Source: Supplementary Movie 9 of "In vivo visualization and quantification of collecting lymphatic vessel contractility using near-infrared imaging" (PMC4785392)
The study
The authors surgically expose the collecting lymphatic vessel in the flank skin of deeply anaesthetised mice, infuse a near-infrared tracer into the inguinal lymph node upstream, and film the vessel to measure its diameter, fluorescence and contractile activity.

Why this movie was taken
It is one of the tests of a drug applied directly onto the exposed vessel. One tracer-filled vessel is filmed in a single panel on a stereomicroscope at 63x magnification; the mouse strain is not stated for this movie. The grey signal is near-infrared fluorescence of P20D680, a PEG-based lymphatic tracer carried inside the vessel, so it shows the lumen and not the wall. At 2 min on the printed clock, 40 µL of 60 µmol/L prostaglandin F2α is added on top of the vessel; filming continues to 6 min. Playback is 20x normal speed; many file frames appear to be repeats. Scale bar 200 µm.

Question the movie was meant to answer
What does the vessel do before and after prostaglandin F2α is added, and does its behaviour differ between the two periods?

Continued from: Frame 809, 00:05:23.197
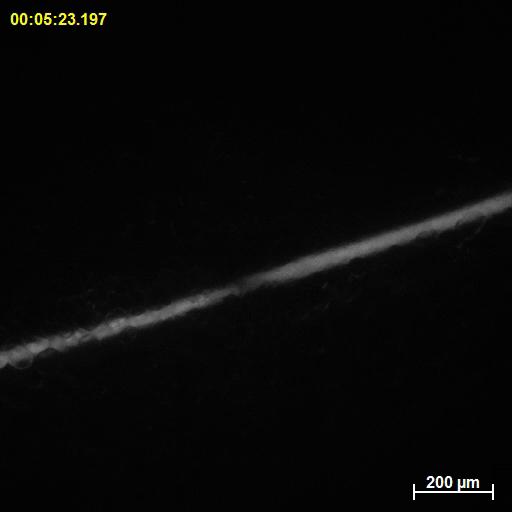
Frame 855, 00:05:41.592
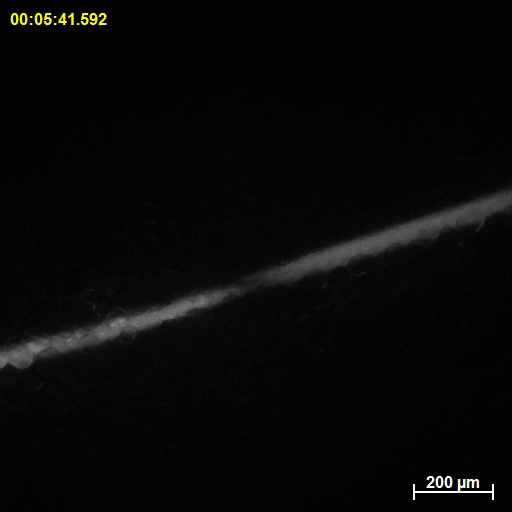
The lymphatic muscle completes its ninth squeeze, lets the vessel refill and starts a tenth about 19 seconds after the ninth began, so the rhythm set up after prostaglandin F2α persists more than three and a half minutes on. The fat-covered stretch is tightest among these views at 5:26.4, about 27 µm, has begun to widen by 5:29.6 with the far segment ahead of it, and levels off near 45 to 47 µm from 5:36.0 to 5:38.4. The vessel opens enough to fill between beats but never regains its 68 µm resting width, so phasic pumping runs on top of a sustained rise in tone.

By 5:41.6 the P20D680 column is drawing in again, to about 42 µm along the fat-covered stretch and 47 µm in the far segment. The outermost adipocyte is still lit from beneath while the lumen nearer the neck has withdrawn, the same order as in the ninth beat. This cell overlaps the lower edge, and the lumen there narrows in the same step as elsewhere, so its late darkening probably reflects its position rather than a contraction spreading outward. The neck brightens as the ninth squeeze deepens, darkens by 5:29.6 and stays faint through refilling, again fitting lymph entering it only early in the beat.

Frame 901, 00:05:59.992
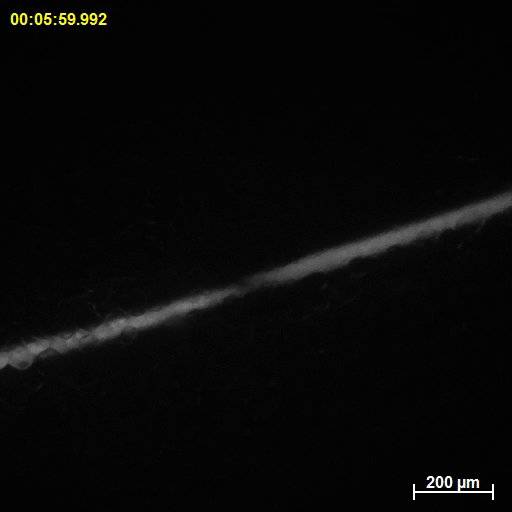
The lymphatic muscle completes its tenth squeeze, lets the vessel refill and is firing an eleventh as filming ends, about 18 seconds after the tenth began. The fat-covered stretch is tight at 5:44.8 and 5:47.2, reopens from 5:50.4 and is near its fullest, about 46 µm, by 5:56.8. By 6:00.0 the P20D680 column has narrowed again to about 37 µm there and 41 µm in the far segment. Brief bulges, first above and then below the lumen, resemble the drifting material seen earlier, not wall movement.

The two periods therefore differ clearly: the baseline held one width with no squeeze, whereas eleven squeezes followed prostaglandin F2α, roughly three a minute. Tone rose as well, since the fat-covered stretch now rests about 30% below its 68 µm baseline and the segment beyond the neck about 15% below its own. This fits FP-receptor signalling both bringing the pacemaker to threshold and raising tone without locking the vessel shut. In lymphatic muscle, pacemaking depends on IP3-receptor calcium release that drives diastolic depolarisation (PMC12425481), a pathway that Gq signalling would feed. Resting tracer brightness has roughly halved since the first squeeze, which suggests that labelled lymph is being cleared, but net transport was not measured. Fluid addition alone was not tested on this vessel.

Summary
A collecting lymphatic drains lymph by rhythmic squeezing. Its muscle cells depolarise to threshold, take in calcium and shorten together, then relax so lymph can refill the lumen; valves give the flow direction. P20D680 shows that lumen. For the whole two-minute baseline the vessel was quiescent, its width steady to about a micrometre. Prostaglandin F2α arrived at 2:00, and the abrupt dimming and blur that followed came at least partly from added fluid and focus. After a slight slow tightening, the muscle fired its first squeeze about 35 seconds later, then others after 26 seconds and every 18 to 22 seconds, eleven in all, the last under way at 6:00.0. Each beat closed within about four to five seconds and refilled more slowly. The fat-covered stretch narrowed to about 40 µm in the first beat and about 28 µm in the later ones. It also refilled less after each early beat: its resting width fell from 68 to about 50 µm and then nearly levelled, and the segment beyond the neck fell from 61 to about 54 µm. The response was therefore phasic pumping on top of a sustained rise in tone, without sustained closure, probably driven by FP-receptor signalling.

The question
Before prostaglandin F2α the vessel rests open and does not contract; afterwards it squeezes about three times a minute and rests narrower. The movie answers clearly that behaviour differs between the two periods, because the baseline is flat at every 0.8-second step. The clearest contrast is the flat baseline against the filled diastole at 3:39.2 and the squeezes at 4:40.0 and 6:00.0. The cause is only partly answered. In the study's vehicle movie, a vessel that was already pumping kept pumping after a DMSO drop and neither narrowed nor dimmed lastingly, whereas another vessel given the same prostaglandin dose narrowed and dimmed. That supports a drug effect on tone, but it does not show that a drop alone cannot wake a silent vessel. Increased lymph transport is suggested, not measured: resting tracer brightness roughly halves as beats accumulate, although it was steady in the baseline.

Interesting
1. The neck at mid-vessel brightens briefly as each squeeze from the third or fourth onward begins, then darkens and stays faint through refilling, while the segment beyond it starts to reopen before the fat-covered stretch. In the first refillings, tracer texture in that segment drifts toward the neck at about 14 µm/s or less. Both observations are moderately certain. A valve or a tonically constricted boundary would explain them, but the valve is a guess and the nodal side is unknown. Prox1 imaging with faster filming would test this.

2. The first squeeze lags the drop by about 35 seconds, and each narrowing lasts roughly nine to ten seconds at half depth, against about five to six seconds in the vehicle movie's vessel. The lag could be drug diffusion, and the long beat prolonged calcium signalling. Timing is certain, mechanism is not. Muscle calcium imaging with vehicle, dose series and FP-receptor blockade would help.

3. In the later beats the far segment dims as it widens and brightens as it narrows, opposite to the fat-covered stretch and to a round lumen simply deepening. The light summed across it hardly changes while its width falls by more than a third, so it may flatten when relaxed; paler lymph entering in diastole could add to this. Confidence is low to moderate because focus varies. Optical sectioning with a wall label would distinguish these.

